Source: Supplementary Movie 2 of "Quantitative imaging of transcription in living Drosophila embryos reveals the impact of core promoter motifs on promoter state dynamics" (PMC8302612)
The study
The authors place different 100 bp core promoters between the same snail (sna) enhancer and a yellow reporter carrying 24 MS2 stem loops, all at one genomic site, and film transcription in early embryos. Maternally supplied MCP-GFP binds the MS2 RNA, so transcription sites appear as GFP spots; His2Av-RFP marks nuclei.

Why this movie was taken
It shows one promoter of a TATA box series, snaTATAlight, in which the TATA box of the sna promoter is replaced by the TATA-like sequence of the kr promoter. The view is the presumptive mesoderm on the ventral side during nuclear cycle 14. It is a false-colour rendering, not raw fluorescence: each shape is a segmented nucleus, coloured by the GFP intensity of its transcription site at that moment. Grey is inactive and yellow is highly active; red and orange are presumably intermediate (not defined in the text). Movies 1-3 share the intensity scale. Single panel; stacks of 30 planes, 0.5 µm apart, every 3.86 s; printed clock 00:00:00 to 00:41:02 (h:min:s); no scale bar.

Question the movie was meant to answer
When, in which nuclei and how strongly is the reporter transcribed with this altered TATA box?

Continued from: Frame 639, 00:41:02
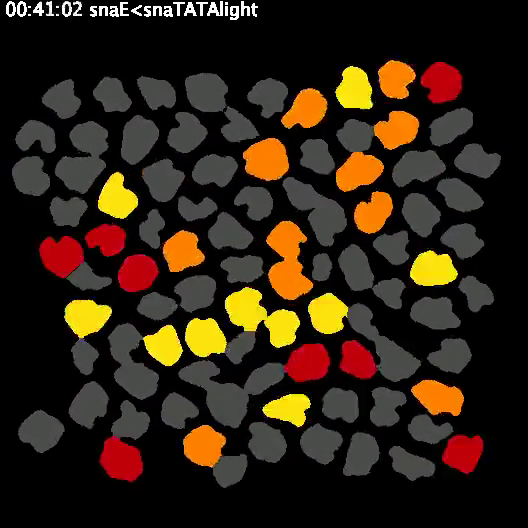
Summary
In the presumptive mesoderm, Dorsal and Twist are known to activate the sna enhancer, which acts on a core promoter where TFIID and polymerase assemble. MCP-GFP reports the nascent RNA on each gene copy. Just after mitosis 13 (00:00) the field was almost silent; single flashes hopped between nuclei for five minutes and never lasted 8 s, so they were probably specks. Firing began asynchronously: one nucleus came on intermittently from 5:55, another from 7:19, and about one in nine was active by 10:17. Recruitment paused around 15:26 to 18:16, then surged, especially from 20:27 to 21:44. From about 24 to 35 minutes the population held near half active, as copies in sustained firing were exchanged for others. Completed bouts typically lasted two to six minutes (median 3.4), broken by brief detection gaps; a transcript needs about three minutes to clear this gene (from PMC13120686). Firing then declined from about 35 minutes to one nucleus in three at 41:02.

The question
The movie answers when and where, but not how strongly. Sustained firing starts in different nuclei between about 6 and 36 minutes, at a median near 20, and 83 of 87 well-tracked nuclei fire at some time. Active nuclei are scattered among silent neighbours; one quarter of the field lagged until about 29 minutes, then caught up. Strength cannot be read: active nuclei fall into the three classes in equal thirds and change class at random every 8 s, in this movie and in both sibling movies. Apparent dips or rises in the top class, such as at 33:50, therefore mean nothing. On the same rendering, one embryo with the normal sna promoter reaches sustained firing at a median near 7 minutes and over 90% active, whereas the TATA mutant stays below about 10%, mostly as single flashes. The TATA-like sequence thus appears intermediate, with late and partial recruitment; one embryo per promoter is weak evidence.

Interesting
1. The nuclei change from round (00:00) to indented and lobed (33:50, 41:02), and do so with all three promoters, so it does not depend on reporter activity. In other work, lamina proteins such as Kugelkern lobulate nuclei when overexpressed (PMC10660854). I am fairly sure the outlines change, less sure they follow the envelope. Lamin imaging, with and without Kugelkern, would test this.

2. In the last three minutes the smallest quarter of outlines is active about 5% of the time and the largest about 59%, a link nearly absent at 26 to 34 minutes. Small nuclei may be leaving the imaged depth, so the late decline is probably partly lost detection; alternatively, Snail may repress its enhancer (PMC12402238), or shape and transcription may be linked. The sna promoter, driven by the same enhancer, stays near 90% active at 38 minutes, which argues against simple loss of enhancer input. Plotting spot detection against nuclear depth, then filming deeper stacks, would separate these.

3. Neighbours do not switch together: their on-off changes are no more correlated than those of distant nuclei, and swings in the count match independent switching. This fits chance at each gene copy, as in other work where intrinsic noise dominates (PMC13120686). Two reporters in one nucleus, in different colours, would test it. Confidence is moderate, because detection flicker would also look independent.

